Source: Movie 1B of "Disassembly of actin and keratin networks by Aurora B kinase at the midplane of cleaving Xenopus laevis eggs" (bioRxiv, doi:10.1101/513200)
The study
The authors use cytoplasm extracted from Xenopus laevis eggs, with its actin intact, and also fixed zygotes, to ask how the bulk cytoplasm prepares for cell division and what the kinase Aurora B does there. Aurora B is a subunit of the Chromosomal Passenger Complex (CPC).

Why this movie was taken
It is the control reaction, without Aurora B inhibitor. Calcium was added to send the extract into interphase. Beads coated with anti-AURKA antibody act as microtubule organising centres. The extract is a layer about 20 µm thick between two coated coverslips, at 18-20 °C, imaged by wide-field fluorescence with a 20x objective. Cyan: microtubules (Tau peptide-mCherry). Red: CPC (labelled anti-INCENP antibody, which itself promotes CPC activation). F-actin was also labelled in this reaction but is not among the channels named on this movie. Single panel. The label gives 8-48 min; time zero is when the reaction was squashed and warmed. 30 frames; the frame interval is not stated. Scale bar 200 µm.

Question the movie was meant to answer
How are microtubules and the CPC arranged in the extract, and how does this change over time?

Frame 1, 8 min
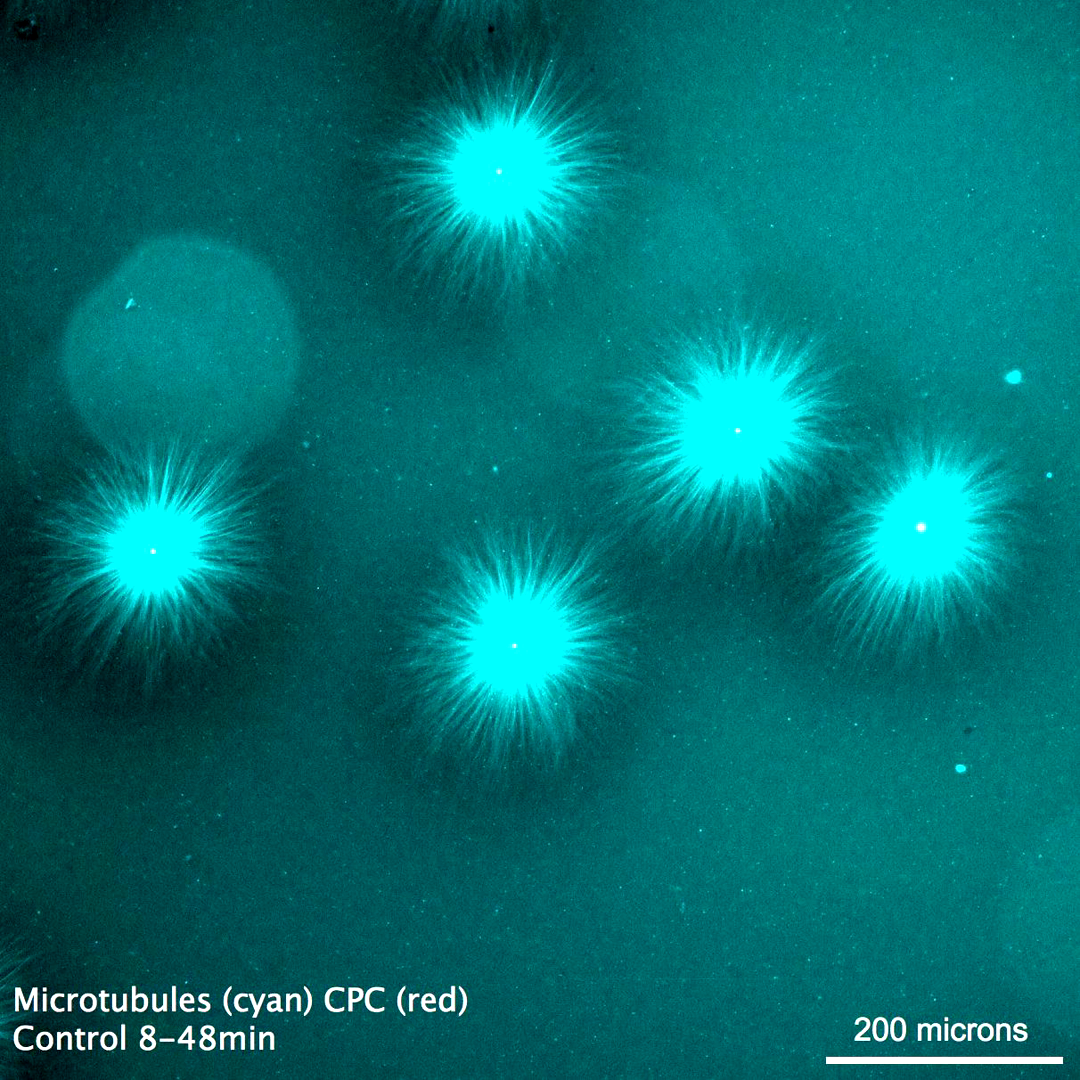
Xenopus egg extract is undiluted cytoplasm that can still build the large microtubule asters that organise the zygote between mitosis and cleavage. Here, calcium mimics fertilisation and drives the extract out of its meiotic arrest into interphase. Anti-AURKA beads stand in for centrosomes, nucleating microtubules whose plus ends point outward. In other work on these asters, growth continues by nucleation away from the centre. Where neighbouring asters meet, antiparallel microtubules form an interaction zone that can recruit the CPC, much as the midplane between sister asters does in zygotes, where it helps position the furrow. With Aurora B uninhibited, this control tests whether and when the CPC arrives there, and what then happens to the microtubules.

At 8 min the asters are young and still separate. Five complete ones radiate from single beads, with microtubules reaching roughly 100 µm and tapering into sparse tips. The closest pair has nearly closed its gap, but no boundary has formed. CPC signal stands out only at the beads, perhaps antibody capture or bead fluorescence rather than active complex, and no CPC lines are visible between asters. The dimmer cytoplasm around the asters probably reflects Tau probe drawn onto microtubules.

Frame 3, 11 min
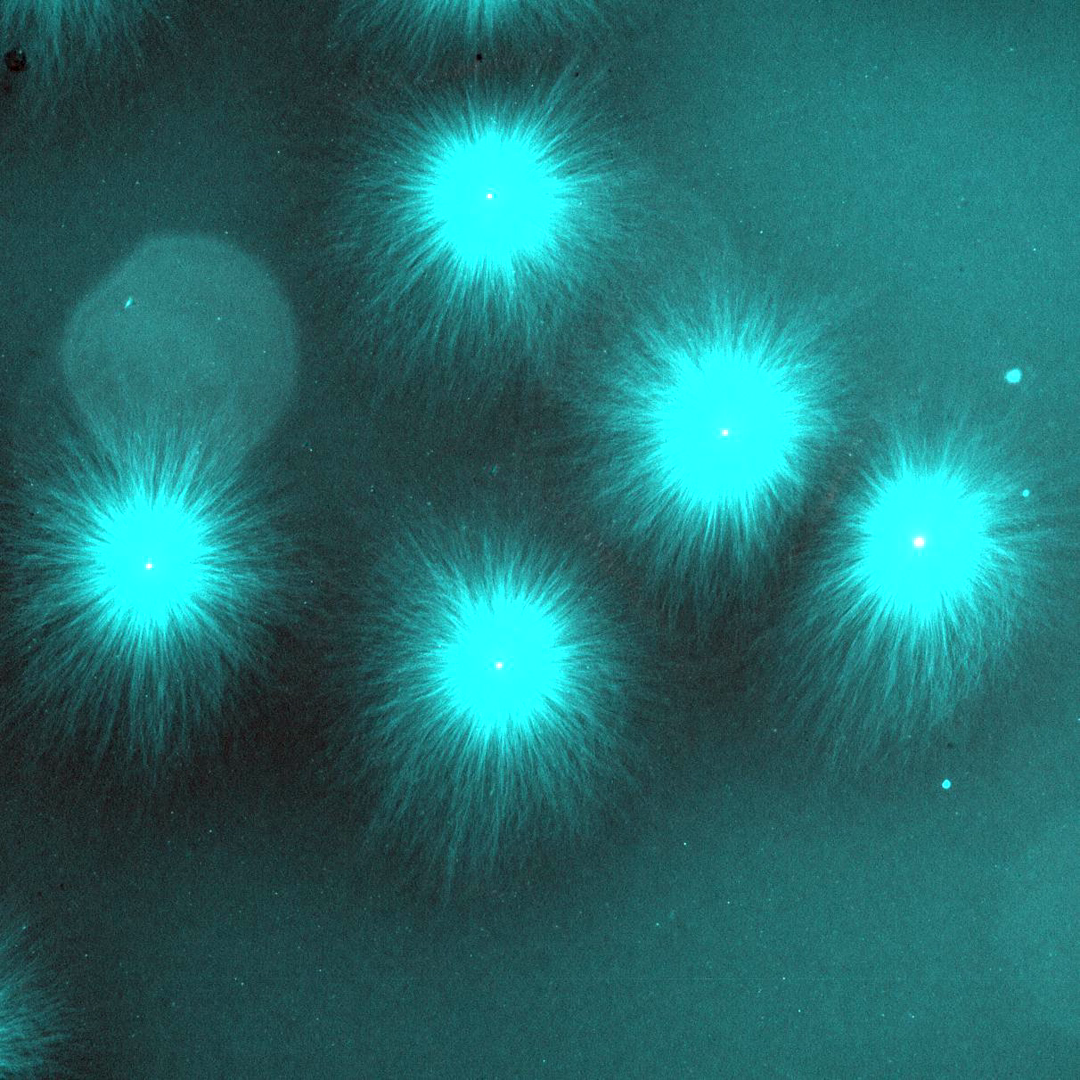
The asters are growing rapidly into free cytoplasm. The lower central aster's leading edge advances from about 110 to nearly 190 µm from its bead in about 3 min. That is just under 30 µm/min, near the 30 µm/min plus-end growth rate measured in interphase egg extract, where whole asters usually expand at about 20-22 µm/min (PMC5207775). Its periphery also fills with dense fibres, as expected if new microtubules nucleate away from the bead, although single microtubules cannot be resolved.

The CPC is already arriving where edges first come close. Faint bands lie between the closest pair (the central and right asters), between the central and lower asters, and above the upper aster, facing a neighbour outside the field. CPC background also rises everywhere, probably from display scaling, which could have hidden weaker bands earlier.

Expansion is lopsided. The closest pair extends far on open sides, but the facing sides stay short and leave a microtubule-poor strip, so their edges are probably limiting each other, perhaps through plus-end destabilisation in antiparallel overlaps. Central-right and central-lower beads each move about 13 µm apart, whereas the upper and central beads come about 16 µm closer, amid a drift that could explain part of this.

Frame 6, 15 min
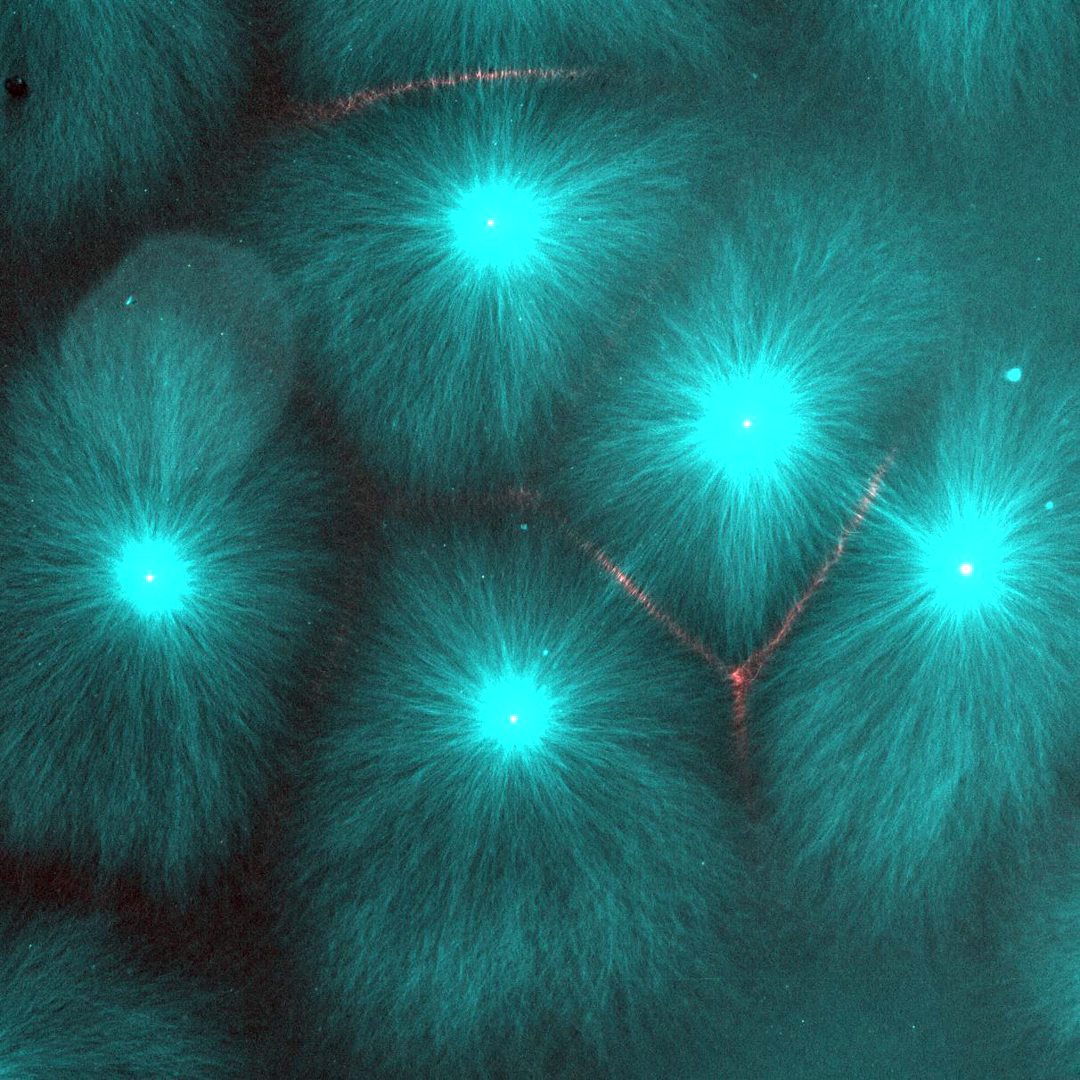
The CPC now gathers strongly where asters meet. The faint bands between the central aster and its right and lower neighbours brighten by 12 min, near the shortest path between facing beads, then lengthen sideways as more of the edges come together. These lines join beneath the central aster and a third arm forms by 14 min, bounding three asters at a CPC-rich junction, while an arc spreads above the upper aster. Fine streaks crossing the lines suggest CPC on short antiparallel bundles, and local Aurora B activation probably reinforces recruitment.

Contacts recruit unequally. The upper and central asters, although their beads are closer than the central-lower pair, share only a continuous faint band, present from 12 min and still about a tenth as strong as the central-lower line.

Asters bounded by bright lines move apart: central-right by 34 µm and central-lower by 42 µm. Upper-central spacing shrinks slightly, as the upper aster shifts away from its bright outer arc toward the central aster. The F-actin record of this same reaction shows actin thinning along the two bright lines from 12-14 min, with much less change along the upper-central band. Local weakening of the actin gel is therefore a plausible contributor, alongside dynein; both drive separation in similar extracts (PMC7759381). Open edges still grow at roughly 25 µm/min.

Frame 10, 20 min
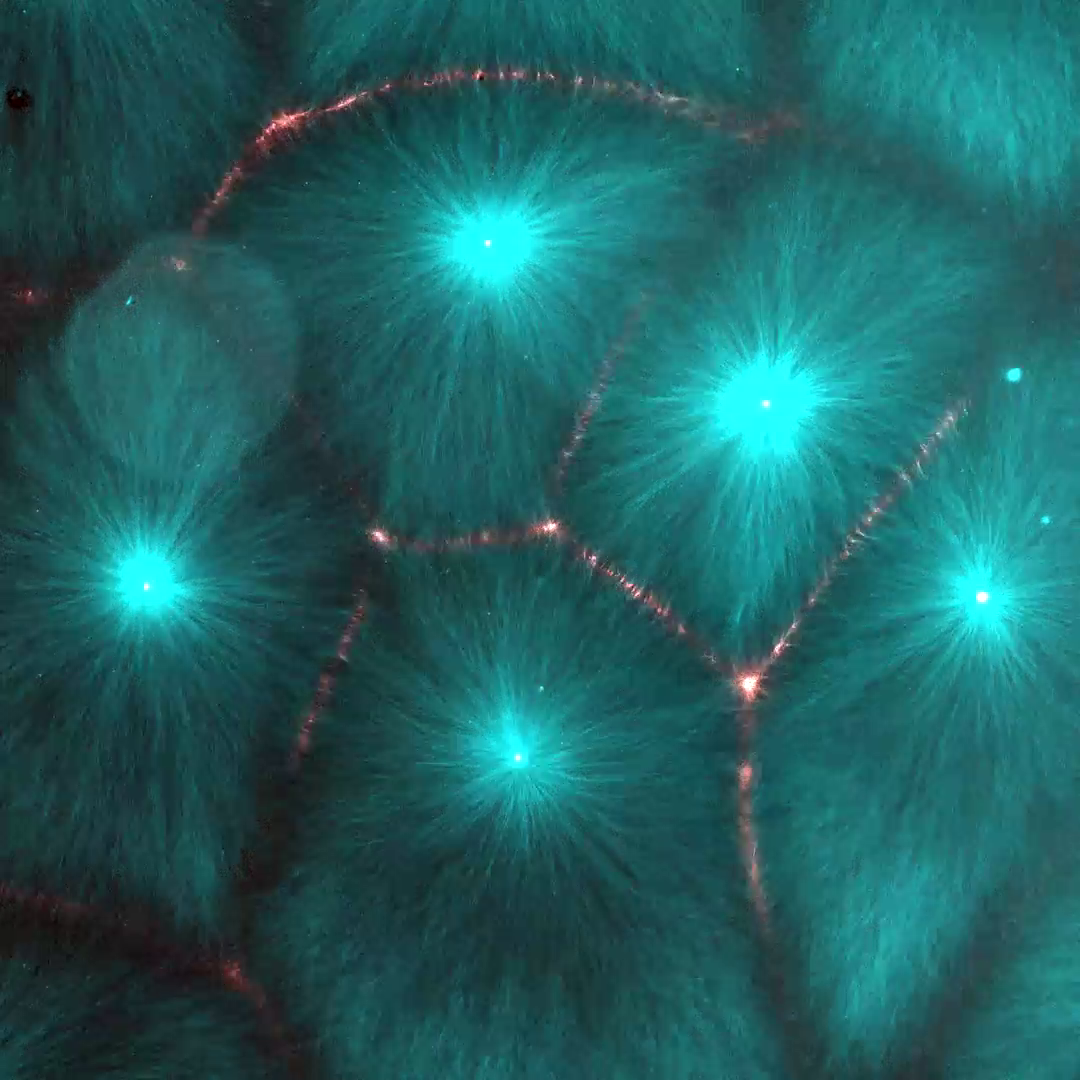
The asters run out of free cytoplasm and the CPC zones link into a polygonal network, like the boundaries of future cells. Each line lengthens outward as more distant edges meet. The arm below the three-way junction extends steadily, and the faint left-lower band, traceable since 14 min, becomes a distinct line. The upper-central band also sharpens into a line, roughly two to three times stronger than at 15 min, so the CPC built up slowly there rather than arriving late.

The CPC becomes coarser: fine streaks turn into brighter, separate bars crossing the boundaries, with the strongest foci at junctions. Antiparallel bundles are probably coalescing, with CPC feedback reinforcing them.

Central and lower beads separate by nearly another 50 µm, but upper-central spacing stays near 275 µm even though its line strengthens and, in the F-actin record of this reaction, actin there thins from about 18 min. Both asters are also moving away from their other boundaries, the upper one away from its outer arc and the central one away from the lower aster, so one boundary's CPC does not predict that pair's spacing.

The lower and right asters' bright cores shrink more than the others', suggesting that central microtubule density falls, although display scaling or focus may contribute.

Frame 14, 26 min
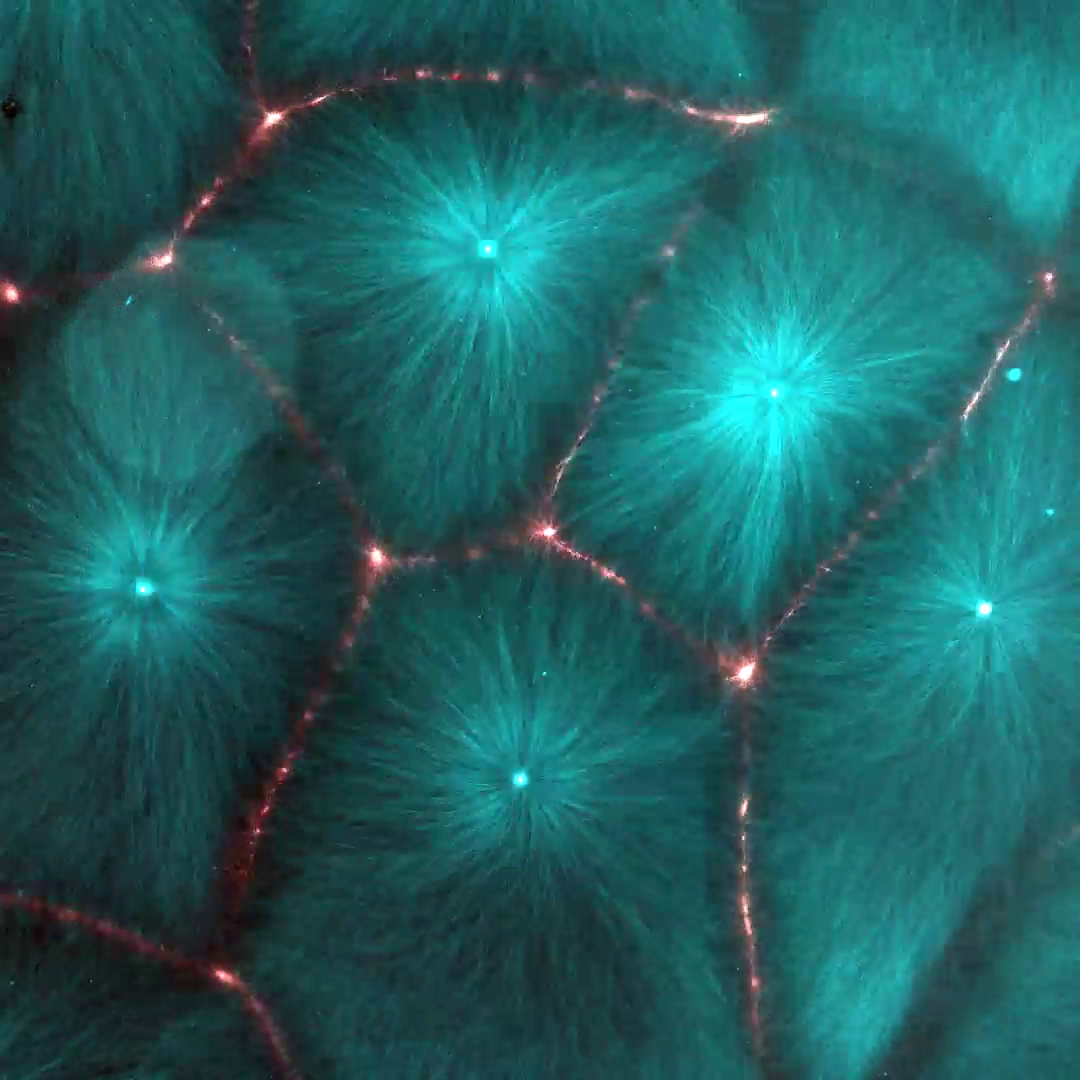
The CPC network is now nearly closed, so the extract is divided into aster-sized territories. Lines run along microtubule-poor strips that were already there: the left-lower line extends down almost to its next junction, the left-upper line fills in, and the central-right line reaches an upper corner. Recruitment thus follows the initial meeting of asters, and even the boundary above the central aster carries a faint CPC band, though no clear line yet.

Older lines change too. The upper-lower line breaks into faint, spaced patches while its end junctions stay bright, so CPC-coated bundles are probably merging or being redistributed, or lost between nodes.

The dense aster centres thin out: the lower and right asters' by 22-23 min, the left and upper by 25-26, and the central only partly. Around the left bead the inner signal falls by nearly half while the signal about 50 µm out holds steady, which display scaling alone would not produce. A dark ring there suggests microtubules are being released from the bead, or nucleated less, while the periphery persists.

The central and lower beads still move apart, by about 26 µm, but upper-central spacing holds despite its lengthening CPC line.

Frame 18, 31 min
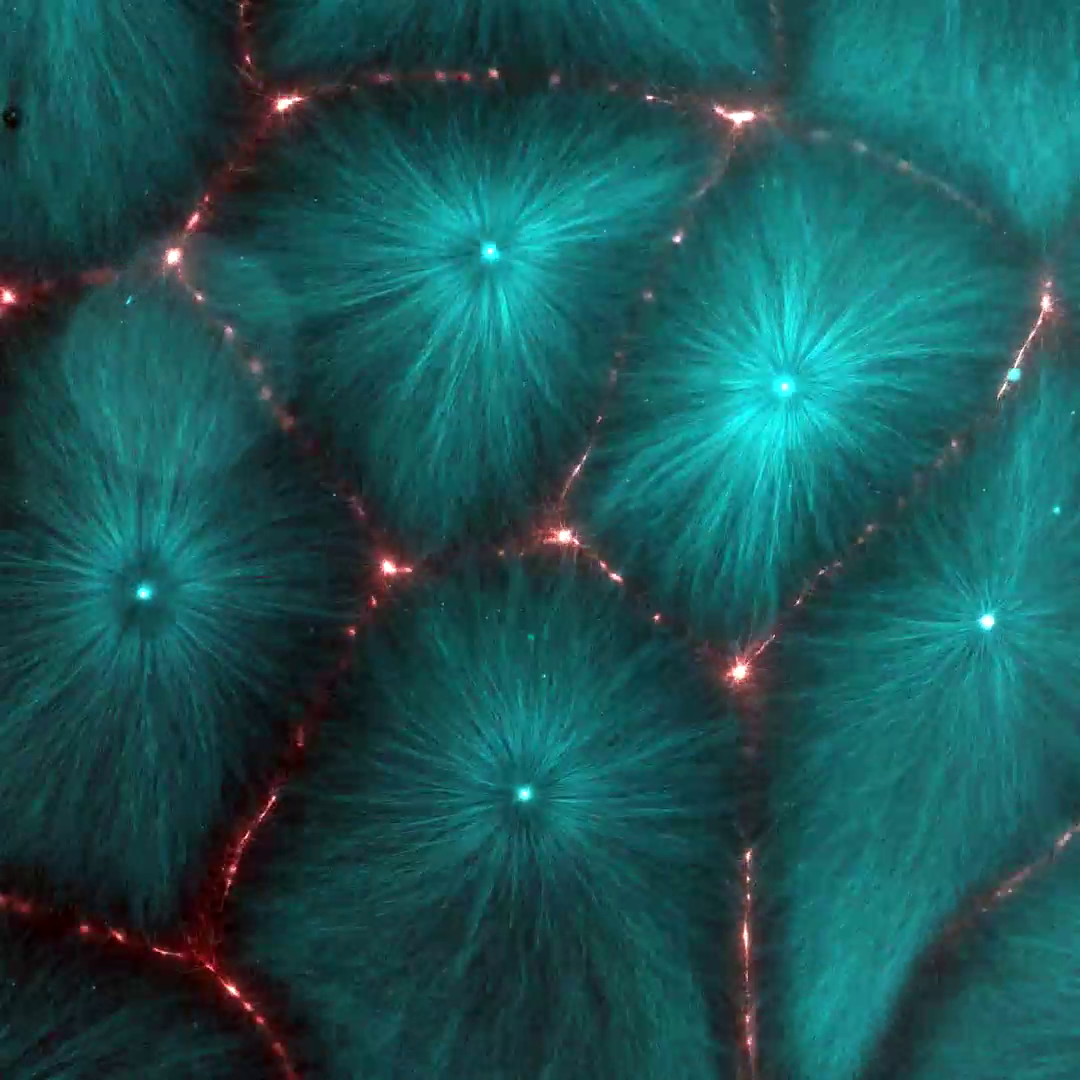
The CPC network all but closes while its older lines break up. The faint band along the last open boundary, above the central aster, strengthens into a row of patches, and the upper-central line reaches its top junction, so these boundaries were slow rather than resistant to recruitment.

Elsewhere, the central-lower and upper-lower lines thin to isolated foci, and the right-lower line fades just below its upper junction while persisting farther down. Some surviving segments are long streaks lying along the boundary. CPC-bound bundles are probably coalescing or being pulled toward nodes, though local release is possible. The strips flanking several boundaries darken, especially left-lower, but the microtubule-poor area overall stays at about 57% of the field, so edges have not clearly drawn back and part of the darkening may be display scaling.

The central aster's dense core now disperses, leaving a shallow dark ring around its bead and coarser radial bundles. Falling bead nucleation or microtubule release could do this, resembling the hollowing of asters in large zygotes. The right aster shows no clear ring.

Central and lower beads separate by another 4%; upper-central spacing barely changes.

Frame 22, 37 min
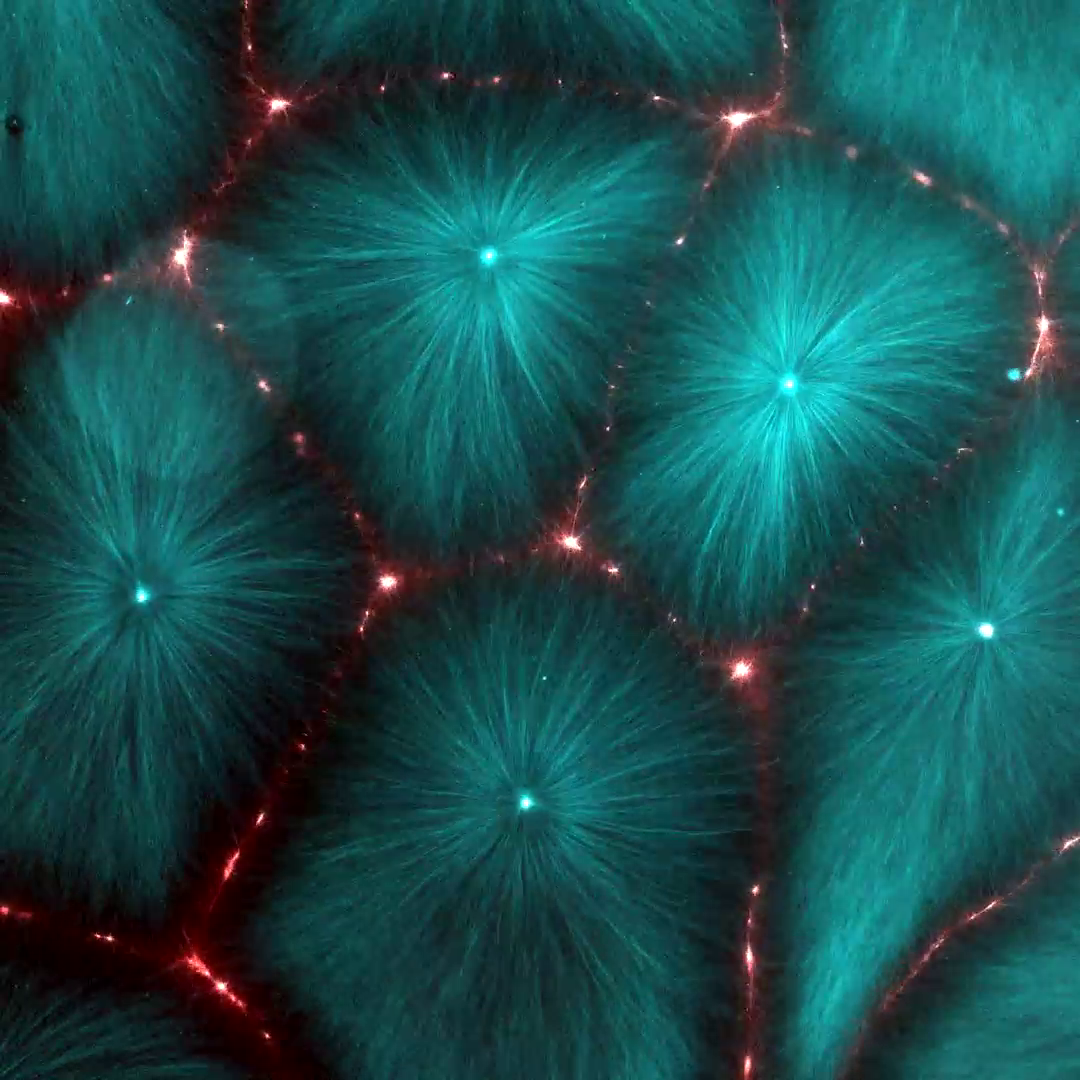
The aster territories are now stable, while their CPC boundaries keep remodelling. Several CPC lines condense into foci and nodes. The central-right line is reduced to scattered spots, and the gap below the upper right-lower junction lengthens as the streak beneath it shortens. At the central-right upper corner a long CPC streak contracts from both ends: its lower tip rises about 15 µm while the bright node at its top descends about 20 µm, beside a particle that barely moves. That favours contraction or sliding of CPC-bound bundles over bulk flow, perhaps by minus-end motors, though CPC could also dissociate at the tips. Recruitment has not stopped, because from about 33 min a fresh arm builds above this node, linking it to a new three-way corner.

The microtubule-poor corridor is deepest between the left and lower asters, where only diffuse CPC and a few streaks remain. Such areas now start to expand, from about 57 to 59% of the field, so local microtubule loss or edge retreat is likely.

The dark rings around the left, lower and upper beads fill in gradually from about 32 min rather than in one step. That argues against a sudden focus change and suggests partial renewed nucleation near the beads, so the earlier release was not complete.

Central and lower beads separate by only about 2%, so outward movement is slowing.

